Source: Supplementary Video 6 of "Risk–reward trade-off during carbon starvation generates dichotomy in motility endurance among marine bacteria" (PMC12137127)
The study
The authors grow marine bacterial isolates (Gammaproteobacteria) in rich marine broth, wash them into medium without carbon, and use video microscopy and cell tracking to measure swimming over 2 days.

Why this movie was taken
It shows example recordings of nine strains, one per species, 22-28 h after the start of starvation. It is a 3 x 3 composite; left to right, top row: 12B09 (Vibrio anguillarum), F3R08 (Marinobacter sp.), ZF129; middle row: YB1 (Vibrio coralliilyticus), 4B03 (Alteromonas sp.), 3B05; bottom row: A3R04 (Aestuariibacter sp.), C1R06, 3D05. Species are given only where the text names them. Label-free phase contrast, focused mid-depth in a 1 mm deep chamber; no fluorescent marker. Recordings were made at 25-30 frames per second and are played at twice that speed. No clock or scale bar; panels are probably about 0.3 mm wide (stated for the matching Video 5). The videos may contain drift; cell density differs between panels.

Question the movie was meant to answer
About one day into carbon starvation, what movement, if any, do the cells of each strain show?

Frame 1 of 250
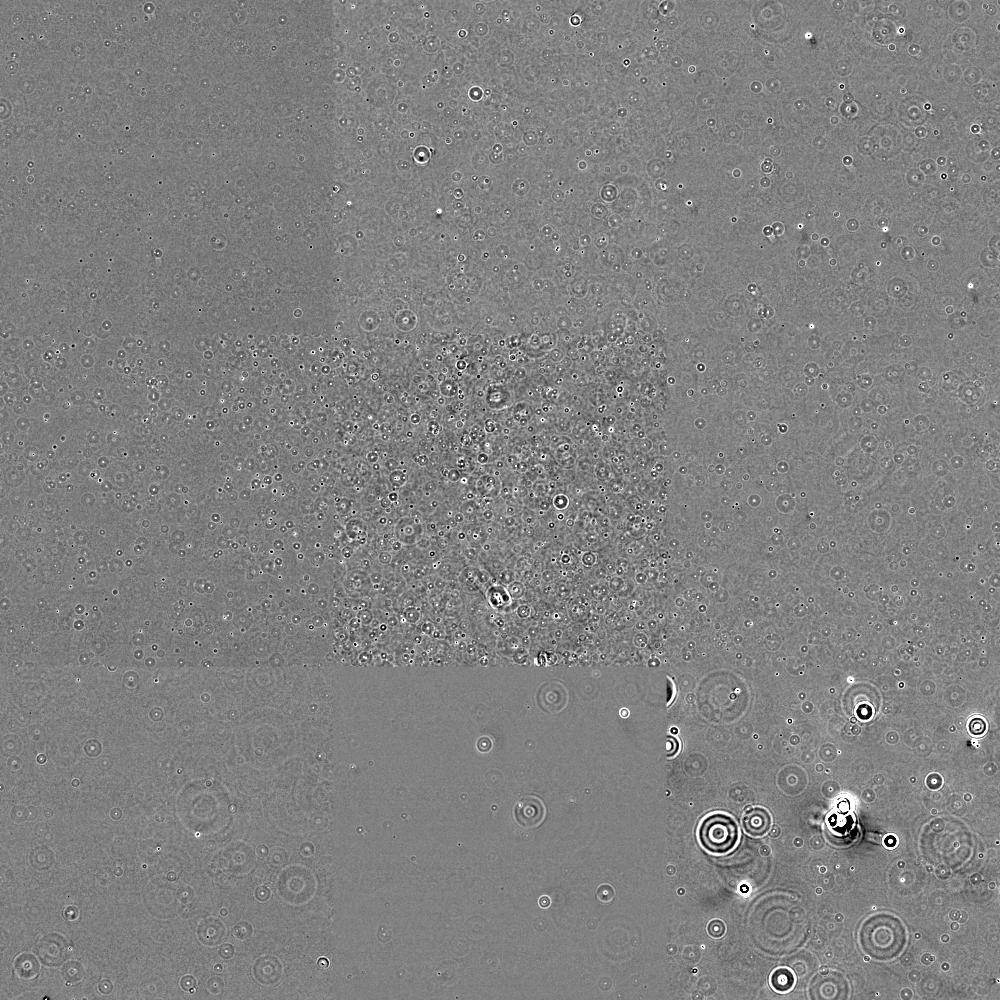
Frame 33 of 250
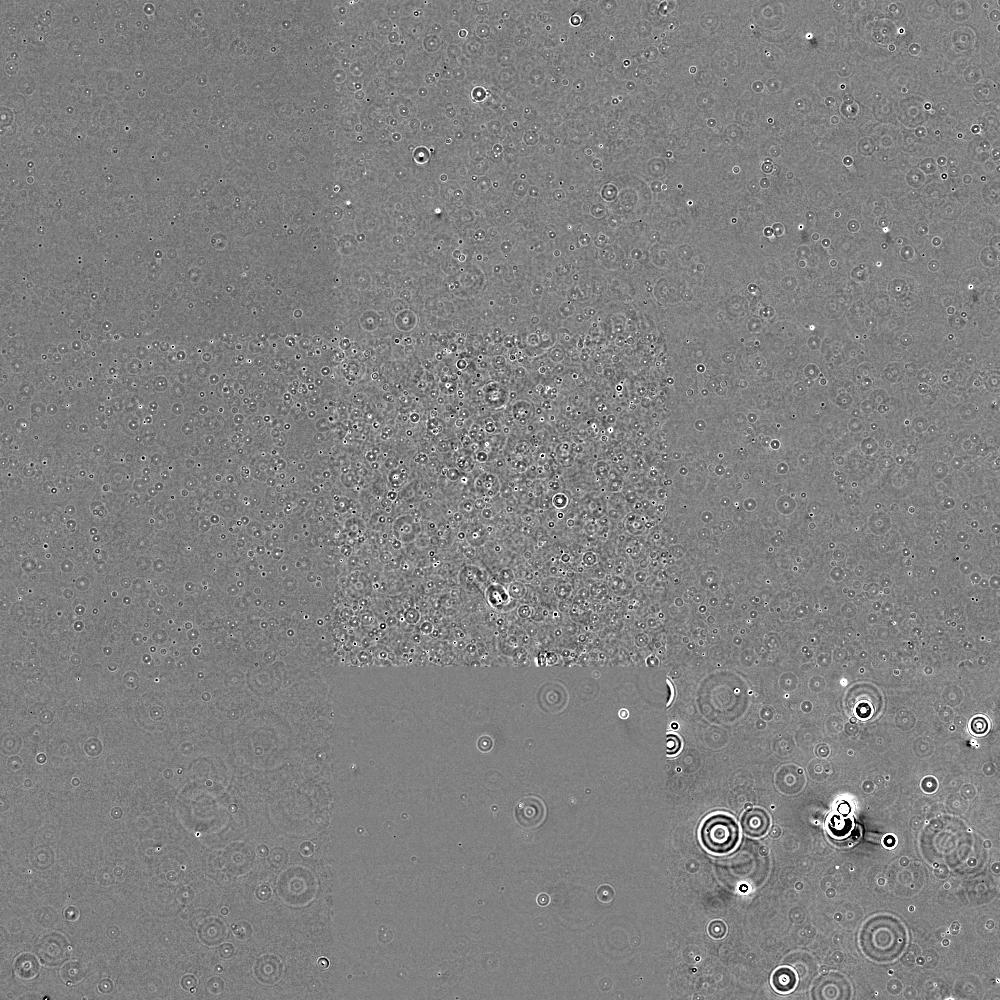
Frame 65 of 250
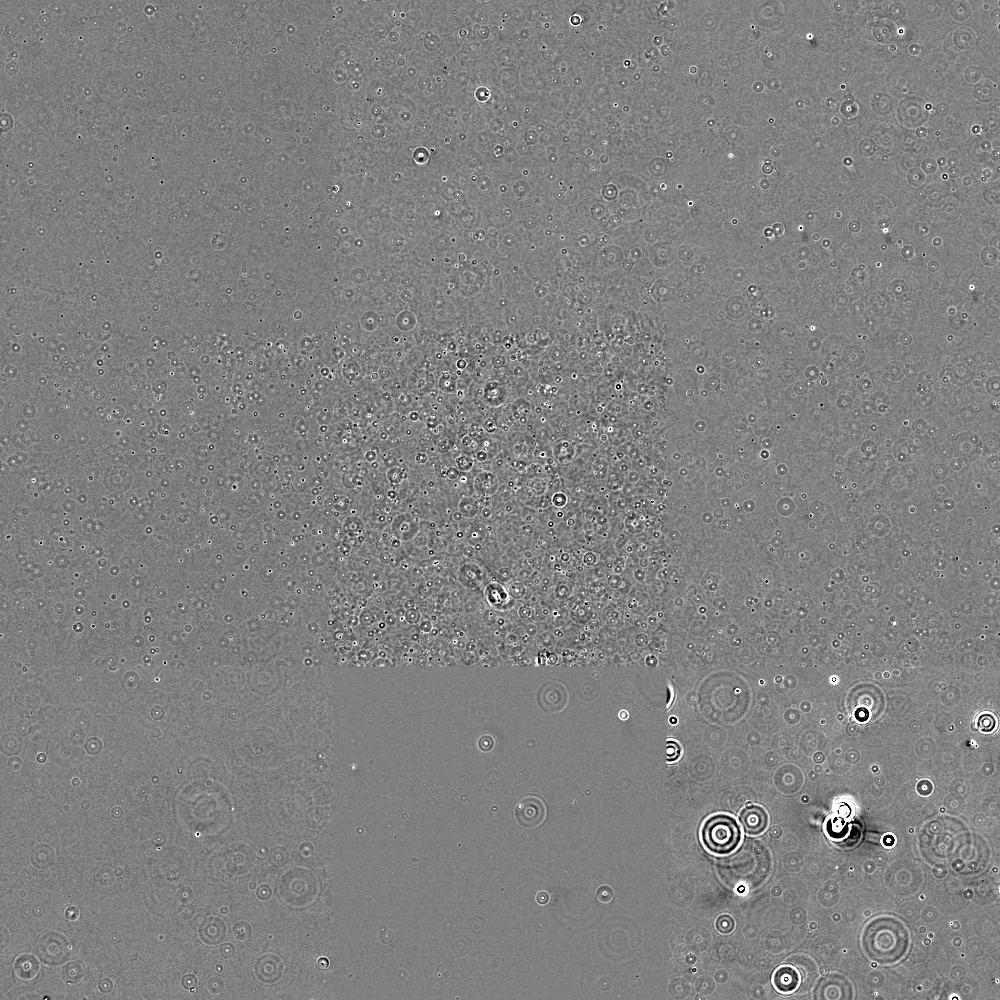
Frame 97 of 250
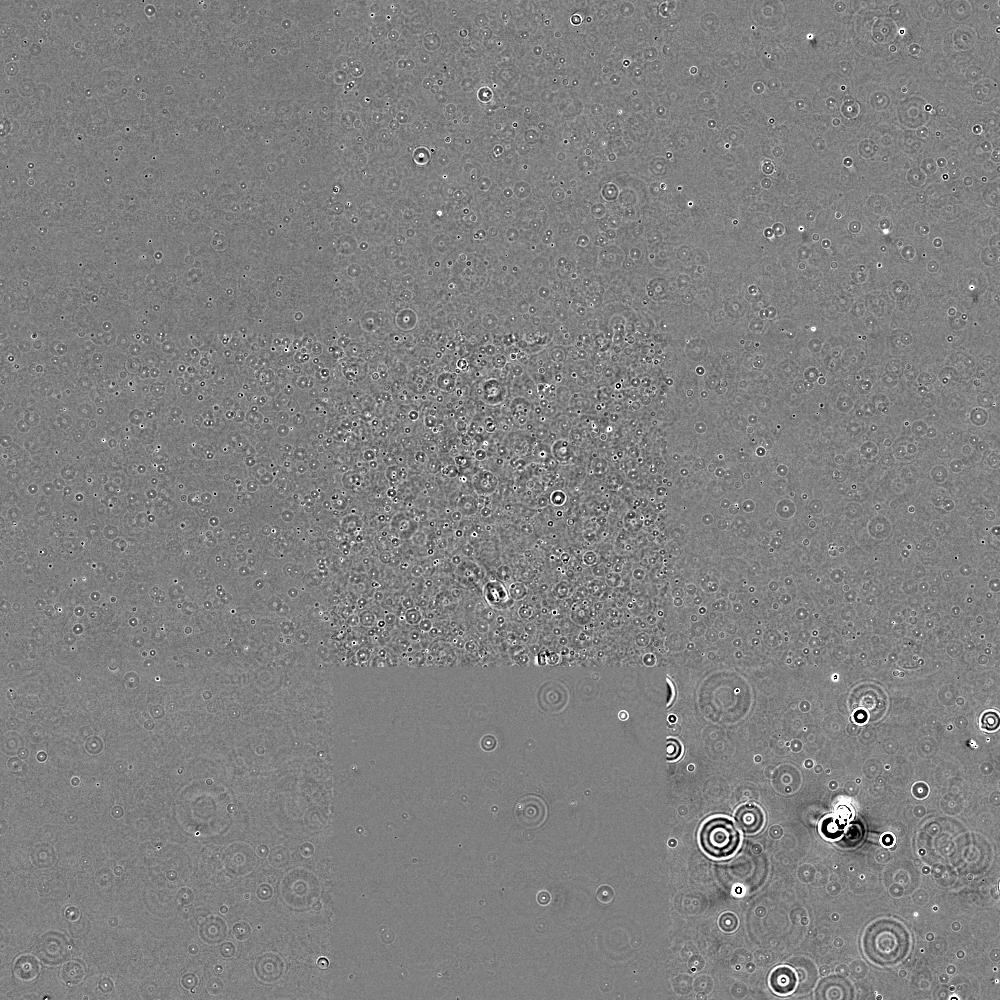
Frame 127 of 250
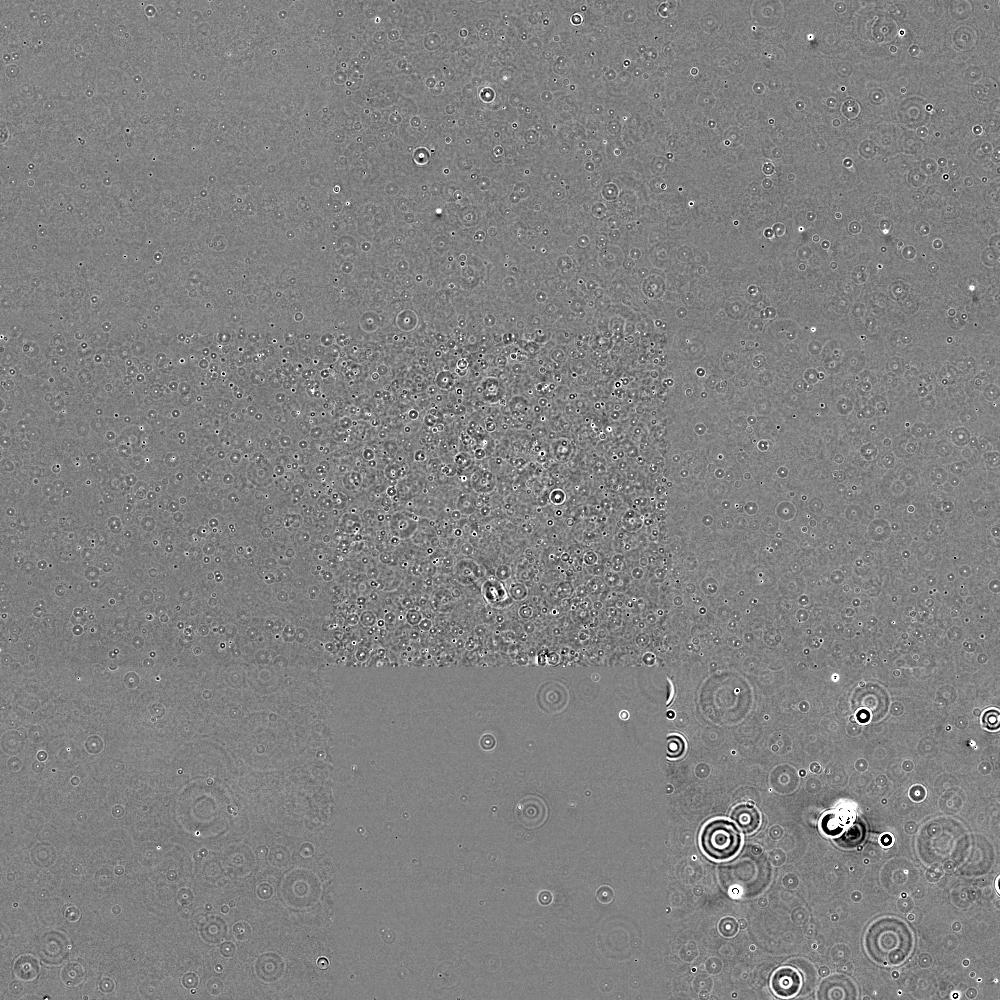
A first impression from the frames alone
Fast swimmers and fixed residents coexist in one strain and one medium a day into starvation. Seen in frames: about ten A3R04 cells per one-second interval run up to 40-60 µm past ringed neighbours that stay fixed, and no cell is seen switching state. Established: swimming needs an energised flagellar motor. Inference: individuals differ in reserves, flagella, motor state or viability. A stable split could spread risk within a clone, but residents may simply be dead or never have been motile.

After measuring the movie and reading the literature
Swimmers and non-swimmers mixed in one starved strain
A day into starvation, fast-swimming and merely drifting bacteria of the same strain share one field of view, as the authors already measure and discuss; one of 44 tracked swimmers in one strain visibly stopped for about a second and a half and swam off again.

The reader saw fast swimmers and fixed residents within one strain of day-starved marine bacteria, and suggested a division within a clone.

The mixture is real in two of the three strains named. A speed cutoff alone is not enough: the non-motile control strain D2M19 gave 19 of 224 false 'fast' tracks. I therefore asked for a net path of about 18 micrometres within 25 frames. This was met by 21 of 273 tracks in A3R04 and 45 of 414 in 3B05, but by none of 1,393 in six panels of the non-motile control, Video 5. In crowded 4B03 only 2 of 344 passed; streaks are visible by eye but remain uncounted. In 3B05 the swimmers crowd low in the panel, 73 of 107 fast tracks in the bottom quarter, unexplained.

Two details need correcting. Many residents drift slowly rather than staying fixed. And at least one A3R04 cell, of 44 fast tracks, changes state: it swims into an empty spot, rests about 1.5 seconds and swims away, with unchanged diffraction rings, so not by swimming along the viewing axis. I viewed all 20 flagged changes. In 12B09 seven of ten look like slowing or starting, mostly not depth-checked; 3B05 and 4B03 gave no clean case. Against frequent switching, none of 50 long-tracked A3R04 residents was seen to start. A snag on an unseen strand could also explain the pause.

The main finding is already in the paper. It tabulates motile fractions, 0.57 fed and 0.15 starved for A3R04, and a supplementary section offers the same bet-hedging idea and the alternative that cells swim only part of the time. A reviewer raised the same point from the videos.

The movie cannot test the cause. The paper's figures suggest a mixture: about 43% of growing A3R04 cells carry no flagellum, as many as fail to swim when fed, so part of the resident class precedes starvation and the rest is added by it. Fed residents are also seen in Video 7. Dead cells average about a tenth in the strains stained, A3R04 not among them. Washing itself does not abolish swimming in the seven strains tested, again without A3R04.

What is left is the brief stop. The authors said pauses could not be reliably determined and expected switching to take much longer than 30 seconds; their averaged speeds would hide it. Pauses are known in another single-flagellum species, at under 1% of events in liquid. One event is not a rate.

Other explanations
1) Cells without a flagellum from the start as the main cause: about 25%, raised after opening Extended Data Fig. 4a (about 43% of A3R04 and 60% of 4B03 growing cells have none). For: fed residents keep their label to the end of Video 7. Against: the fraction doubles on starvation.
2) Shearing by washing as main cause: under 5%. Washing in growth medium leaves motility high while starvation buffer cuts it (7 strains including 4B03, not A3R04).
3) Dead cells or debris as main cause: about 15%. SYTOX-dead share averages 0.11 in limokinetic strains, measured in 3B05 but not A3R04.
4) Stable bet-hedging split: about 20% as an added feature; raised by the authors; needs long tracking. 0 of 50 starts fits it; the paused cell does not fit strictly closed classes.
5) Drift, optical dirt or splicing as the whole pattern: under 3%.
6) For the pause only: snag on an unseen strand about 35%; depth-axis swimming under 10%; tracker swap about 5%.

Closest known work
PMC12137127 (opened; the source) is nearest: same mixture, same hypotheses, more data. Left as new: one visible stop-and-restart in A3R04.
PMC13188907 (opened at passages): P. aeruginosa run-reverse-pause; under 1% of motility events in ordinary liquid, more after agar. Same kind of event; fed cells, other species.
PMC6424402 (opened at passages): polar gammaproteobacteria eject flagella on nutrient depletion; a route to residents; no coexisting swimmers tracked in what I read.
PMC9973297 (opened at passages): about 1 of 3 antibiotic-adapted E. coli keep swimming, linked to membrane energy; same kind of mixture, different stress.
PMC6504787: opened, search terms gave no match. PMC6282208: abstract only; B. subtilis motile/sessile bet-hedging.

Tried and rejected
Drift or duplicated frames. Speed cutoff alone as proof of swimming: fails in D2M19, replaced by net path. Residents as optical dirt: at least many diffuse. Depth-axis swimming as cause of the A3R04 pause. Flagged switches: 8 of 20 are swaps (A3R04 139; 12B09 179; 3B05 209, 357, 62, 55, 211, 255 counted with 4B03 303 make 9 of 20), 3 unresolved; 3 of 3 in Video 5 are ring edges. Tracker-based motile fraction as the true one: rejected. 4B03: too crowded to track. Re-feeding curve of A3R04: symbols not legible enough to use.

